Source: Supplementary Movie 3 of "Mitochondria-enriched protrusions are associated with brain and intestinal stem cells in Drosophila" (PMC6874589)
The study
The authors examine quiescent neural stem cells in the Drosophila larval brain, and the neuroblasts (NB) they become on reactivation, using electron microscopy, immunostaining and live imaging. They also treat larvae with the microtubule-stabilizing drug Taxol.

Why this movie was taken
It is a no-Taxol control for the drug experiment, showing one activated neuroblast in prophase in a live, dissected brain. Control larvae were hatched on normal food and their brains mounted in insulin-containing medium. The neural stem cell driver insc-gal4 expresses EB1-EGFP, which binds growing microtubule plus ends, and CD8-GFP, a membrane marker. Both are green fluorescent proteins, and the movie is a single greyscale panel, so the two are not separated by colour. Labels read "NB" and "EB1". In the companion prophase neuroblast from a Taxol-treated brain, the paper identifies the black sphere as the nucleus. Confocal live imaging; scale bar 3 µm; 13 frames; no clock is printed and the frame interval is not given.

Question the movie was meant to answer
How does the EB1 signal behave over time in an untreated neuroblast in prophase?

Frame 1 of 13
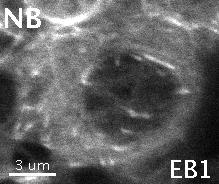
This neuroblast is a reactivated stem cell of the larval brain, preparing to divide into another neuroblast and a smaller daughter. Its microtubules grow and shrink at their plus ends, and EB1 binds the growing tip, loading onto new lattice and falling off as it ages, so each growing end should carry a short, moving comet. From other work, the apical centrosome of a fly neuroblast nucleates microtubules throughout interphase, while the second stays inactive until it matures in prophase (PMC7433902). One or two asters might therefore be expected. The movie asks how EB1 behaves when this turnover is undisturbed, as the baseline for Taxol, which stabilizes microtubules.

Here the nucleus, about 6 µm across, still excludes most of the diffuse EB1 that fills the cytoplasm, so its envelope probably remains a barrier, as expected in prophase. Streaks hug the nuclear edge, the longest about 2 µm, and others lie across the nucleus. Those are probably microtubule ends running over the nuclear surface or in folds of the envelope, though one optical plane cannot exclude ends inside. Scattered cytoplasmic spots may be further plus ends, or CD8-GFP on internal membranes; the very bright arc on the adjoining cell fits cell-surface CD8-GFP. No centrosome is unmistakable, and only movement will show which signals are growing tips.

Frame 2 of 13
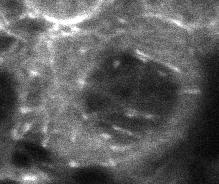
Some of this neuroblast's microtubules are growing, and the nuclear surface looks like one of their tracks. The clearest case is the streak at the nuclear edge nearest the cell's free side, which has shifted roughly 0.6 µm outward and now reaches almost to the cortex. That is what EB1 should do as it loads onto new lattice and leaves the old, if this is the same tip. Along the upper envelope, the long streak has opened into two shorter ones: the end toward the free side has advanced about 0.4 µm, while the other end has moved about 0.3 µm the opposite way. The long streak was therefore probably two overlapping comets growing apart, not two tips following each other, though one step cannot prove it. The streaks over the nucleus have also changed length and spacing, and I cannot yet match each tip.

Several cytoplasmic spots barely moved, so they could be CD8-GFP membranes, other fixed structures or paused ends. The nucleus still excludes diffuse EB1, so its envelope probably remains a barrier. Without a frame interval, growth speed stays unknown.

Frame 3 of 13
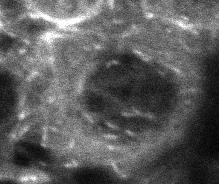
Microtubule turnover continues around the nucleus, with different ends behaving differently. The tip that had nearly reached the cortex on the cell's free side has lost most of its EB1, leaving a faint streak in the same place. An end that stops growing, for example on meeting the cortex, would lose EB1 this way, though a tip leaving the focal plane would look the same. Elsewhere, two spots on the nuclear edge opposite have become short streaks along it, the clearer one shifted about 0.3 µm along the envelope toward the lower margin. A streak of about 1 µm now reaches toward that margin, probably newly growing or newly in-focus ends, and a tip over the lower nucleus has advanced about 0.5 µm away from the free side.

The two streaks on the upper envelope stayed nearly in place, moving under 0.2 µm, so if they are diverging tips they have slowed or paused. Several of the cytoplasmic spots have now moved, vanished or lengthened, so most are not fixed structures. The nucleus still excludes EB1, and no spindle is visible.

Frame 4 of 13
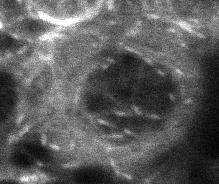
Microtubule ends on the upper envelope are growing apart. EB1 again marks a nearly continuous line of about 2 µm there, but it is longer mainly because the end facing away from the free side has advanced about 0.6 µm, while another end has moved about 0.2 µm the other way. Oppositely growing plus ends explain this better than one paused tip or a single track refilled from behind, though a slight focus shift could also reveal more of the line. Over the lower nucleus, a tip has gone about 0.6 µm further in the same straight direction as in the last interval, so it is probably one growing end. On the deep nuclear edge, the streak following the envelope sits about 0.7 µm further toward the lower margin.

Near that margin, the streak that appeared last frame reaches about 0.3 µm further and now bends along it. That would fit a growing end deflected by the cortex, but CD8-GFP on the membrane there could look similar.

The nucleus still excludes EB1, and no aster or spindle is evident.

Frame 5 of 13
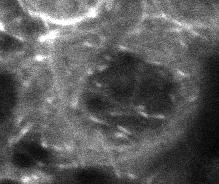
The microtubules over the nucleus are probably growing in opposing directions. Two streaks across its lower half sit about 0.4 µm nearer the cell's free side, while one beside them and another on the lower envelope sit about 0.4–0.5 µm the other way. The nucleus has not shifted to match, so drift of the whole cell cannot explain both. On the upper envelope the same thing happens: the line has parted into two short streaks, each about 0.4 µm further from the other, so the gap marks two ends growing apart as EB1 leaves the lattice between them. With divergence in two places about 4 µm apart, these ends may come from more than one origin, perhaps two centrosomes or nucleation away from centrosomes, though tracks bent along the envelope could also produce this from one.

Toward the lower margin, the bent streak has lost its inner stretch and kept mainly its far end; that favours EB1 on microtubules over the CD8-GFP membrane I considered.

A new spot overlies the nuclear area, but diffuse EB1 remains excluded, so it does not show that the envelope has opened.

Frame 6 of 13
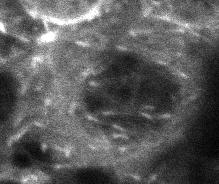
The microtubules over the nucleus now look like an outward-growing array. On the half facing the cell's free side, three streaks have advanced about 0.2–0.4 µm toward that side, while streaks on the other half have shifted about 0.3–0.5 µm the opposite way. The nuclear outline barely changed, so neither drift nor nuclear swelling explains this divergence.

If these are the same tips, their plus ends probably point away from a region near the lower middle of the nucleus, perhaps a centrosome just above or below the focal plane. That region does not easily account for the upper envelope, where a middle tip has gone about 0.4 µm further toward the free side while the tips at either end moved only about 0.1 µm. No centrosome is visible to settle how many origins there are.

The spot that appeared over the nucleus has moved about 0.3 µm with its neighbours toward the deep edge, favouring a growing tip over a fixed structure. On that edge, the tip following the envelope has also advanced about 0.3 µm toward the lower margin. Diffuse EB1 remains excluded from the nucleus.

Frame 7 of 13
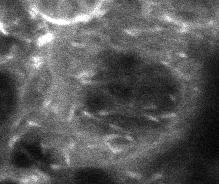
The outward-growing array persists for another interval, which strengthens the case that these streaks are growing plus ends. On the half of the nucleus facing the cell's free side, two EB1 streaks advanced about 0.4 µm further outward, while two near the opposite lower edge moved about 0.3 µm the other way. The nuclear outline held its place, so whole-cell drift is unlikely. Along the deep nuclear edge, another tip has gone about 0.5 µm further toward the lower margin.

Just below the nucleus, short streaks now border a small EB1-poor patch, forming an incomplete ring about 1.5 µm across. These could be diverging ends around an out-of-focus centrosome, microtubules skirting an organelle, or CD8-GFP on an internal membrane.

The spot over the nucleus opposite the free side has probably reached the deep nuclear edge: a streak there trails back over the nucleus, its leading end about 0.6 µm beyond the spot's last position, and joins a brighter cluster. Several comets seem to be converging on this stretch of envelope. Diffuse EB1 remains excluded from the nucleus, and no spindle is visible.

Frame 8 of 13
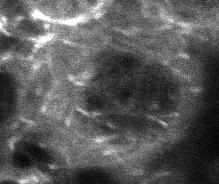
The microtubule plus ends go on growing outward, and several tips can now be followed through successive intervals, which makes replacement by neighbouring comets a weaker explanation. The sharpest streak over the nucleus, on the half facing the free side, has moved its leading end about 0.7 µm further, while the two at the opposite lower edge have moved about 0.4–0.5 µm the other way. These two are approaching the same stretch of envelope at different angles. On the deep side, the tip running toward the lower margin has gained about 0.5 µm.

The incomplete ring below the nucleus has broken up, its brightest pieces moving roughly 0.4–0.7 µm away from the EB1-poor patch. That favours diverging tips over a stable membrane, though a centrosome there remains a guess. In the cluster at the deep nuclear edge, a streak about 1 µm long now reaches into the cytoplasm, its leading end about 0.8 µm further on; it is probably a tip that ran in from over the nucleus.

The bright patch at the border with neighbouring cells has lengthened, probably CD8-GFP membrane shifting in shape or focus. The nucleus still excludes diffuse EB1, and no spindle is visible.

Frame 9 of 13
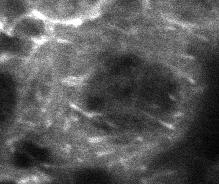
The microtubule array keeps extending outward, and EB1 is gathering on the deep side of the nucleus. At the lower nuclear edge away from the free side, two tips have advanced about 0.3–0.5 µm and now almost touch, forming a nearly continuous 2 µm streak. They reached the edge along different slopes, so this is probably two microtubules crossing or meeting, not successive ends on one track. On the opposite half, the sharpest tip has gained another 0.4–0.5 µm and is leaving the nuclear area for the cytoplasm, its trailing stretch dimmer as EB1 comes off older lattice.

Below the nucleus, spots on either side of the EB1-poor patch have moved about 0.3–0.4 µm farther apart, again favouring a nearby origin, though still no centrosome is visible. Along the upper envelope on the free side, a line that was already faintly visible now ends in a bright tip about 0.3 µm nearer the cortex, as a growing end would. The spot at that cortex has dimmed, perhaps because growth stopped.

The bright border patch has shortened again, so its lengthening was only fluctuation. Diffuse EB1 remains excluded from the nucleus.

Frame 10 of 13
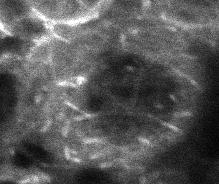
The microtubules at the nuclear edge away from the free side are parting company, as two separate ends should after meeting there. The leading tip has advanced about 0.3–0.4 µm along its straight course, while the one behind has moved only about 0.15 µm and lies at an angle to it, forming a fork. The second end may be slowing as it meets the envelope, but an overlying comet could blur its position.

On the free side, the sharpest tip has gained about 0.4 µm toward the cortex and its neighbour about 0.5 µm. The end on the upper envelope has also moved about 0.3 µm further along the same line, favouring a growing tip over one merely coming into focus.

The streak deep to the nucleus has extended about 0.4 µm outward, leaving a compact bright spot at the nuclear edge. That could be a fresh comet, an in-focus centrosome or CD8-GFP membrane; persistence would help decide. The outward tip probably did not start there, because a leading end has been moving along this line from over the nucleus for several intervals. Diffuse EB1 remains excluded from the nucleus.

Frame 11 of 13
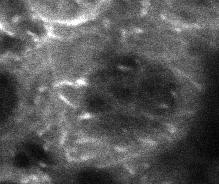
The microtubules reaching the free side are probably stopping at or near the cortex while those on the opposite side keep growing. The sharpest free-side tip has become a blurred spot that no longer advances, and its neighbour has dimmed. The upper-envelope line has crept about 0.3 µm further, to within a few tenths of a micrometre of the cell edge, and lost its bright tip. Loss of EB1 from ends there fits growth ending at the cortex, though a tilt in focus could contribute; uniform bleaching is unlikely because tips on the other side stay bright.

On that side, the leading tip has advanced another 0.5 µm and its trailing stretch has lost EB1, opening a clear gap. The fork's other arm has scarcely moved and has shortened to a bright streak near the envelope, so that end may be paused there, or this may be a fresh comet.

The compact spot at the nuclear edge stayed put while its streak lengthened slightly, which favours a centrosome or CD8-GFP membrane over a single moving comet. Diffuse EB1 remains excluded from the nucleus.

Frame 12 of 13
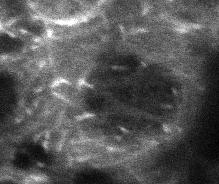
The compact spot at the deep nuclear edge has held its place for a third frame, but whether it is a centrosome remains open. The streak that ran outward from it has detached, leaving a gap of about 0.5 µm, and a short new streak now joins the spot to the nuclear surface. A centrosome releasing one plus end and starting another would look like this. However, the detached tip had been followed in from over the nucleus before the spot stood out, so it probably passed through without being born here, and the new streak could likewise be arriving. CD8-GFP membrane crossed by passing comets, or a bend in the envelope where tips gather, remains possible.

Nearby, the leading tip of the former fork has advanced about 0.4–0.5 µm but dimmed, perhaps slowing or tilting out of plane. The other arm has lengthened to over 1 µm without leaving the envelope, so its growth direction stays unclear. On the free side, the upper-envelope line has nearly vanished, consistent with growth ending near the cortex. A bright spot now lies about 0.4 µm behind the blurred tip, and a fresh short streak lies over the lower nucleus, so new ends may be replacing spent ones. The nucleus still excludes diffuse EB1, and no spindle is visible.

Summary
This reactivated neuroblast keeps its microtubules turning over around an apparently closed nucleus. EB1 loads onto each growing plus end and leaves older lattice, so a growing microtubule appears as a short, moving streak. From the first frames, tips moved apart along the upper envelope, and from about frame 3 two or more over the lower nucleus could be followed: some advanced toward the free-side cortex, others the opposite way, and one ran along the deep nuclear edge toward the lower margin. Most steps were about 0.2–0.5 µm per interval, and the best-followed tips covered about 4–4.5 µm in 10–11 intervals. The nuclear outline barely moved, so this was growth in diverging directions, not drift. By frames 9–12 EB1 had gathered on the deep side of the nucleus, partly as tips crossed the nuclear surface and converged there. In frames 11–12, free-side tips blurred or dimmed near the cell edge, probably as growth ended, while a deep-side tip kept advancing and new streaks appeared. The nucleus held about the same low level of diffuse EB1 throughout, and no spindle was visible through frame 12; frame 13 is blank. With no frame interval, times are frame numbers and growth speeds are unknown.

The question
In this untreated prophase neuroblast, EB1 forms short, mobile streaks that advance, lose signal behind them, disappear and are replaced, as expected of dynamic plus ends. Several tips can be followed through most of the movie in different directions; frames 11–12 add fading near the cortex and fresh streaks. The movie answers partly: mobility and turnover are clear, but speed and lifetime cannot be measured without a frame interval. A single plane cannot separate stopped growth from loss of focus, and CD8-GFP shares the channel, so stationary spots are ambiguous. This is one control cell, so it cannot by itself show Taxol's effect; the companion Taxol prophase movie shows no comparable moving tracks around the nucleus, but it too is one cell.

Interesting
First, EB1 tips diverge in at least two places about 4 µm apart, over the lower middle of the nucleus and on the upper envelope. The divergence is well supported; its source is not. It could be out-of-plane centrosomes, noncentrosomal nucleation or tracks bent around the envelope. Fast z-stacks with a centrosome marker, plus laser ablation of the centrosome, would test it.

Second, signal recurs at the deep nuclear edge, with a compact spot persisting in frames 10–12. It could be a centrosome, CD8-GFP membrane or a place where tips gather. My confidence in a centrosome is low, because the outward tip beside it was traced from over the nucleus since frame 5, and the spot is fainter and less steady than the hubs at the centrosomes of dividing neuroblasts in the companion movies. A centrosome marker in a second colour, with EB1 imaged without CD8-GFP, would decide.

Third, tips reaching the free side lose EB1 near the cortex (frame 3, frames 11–12), while a deep-side tip keeps growing. The cortex may end growth there. My confidence is low to moderate, because focus could contribute. Volumetric imaging with tubulin and cortical markers would show whether the microtubules stop, shrink or bend.

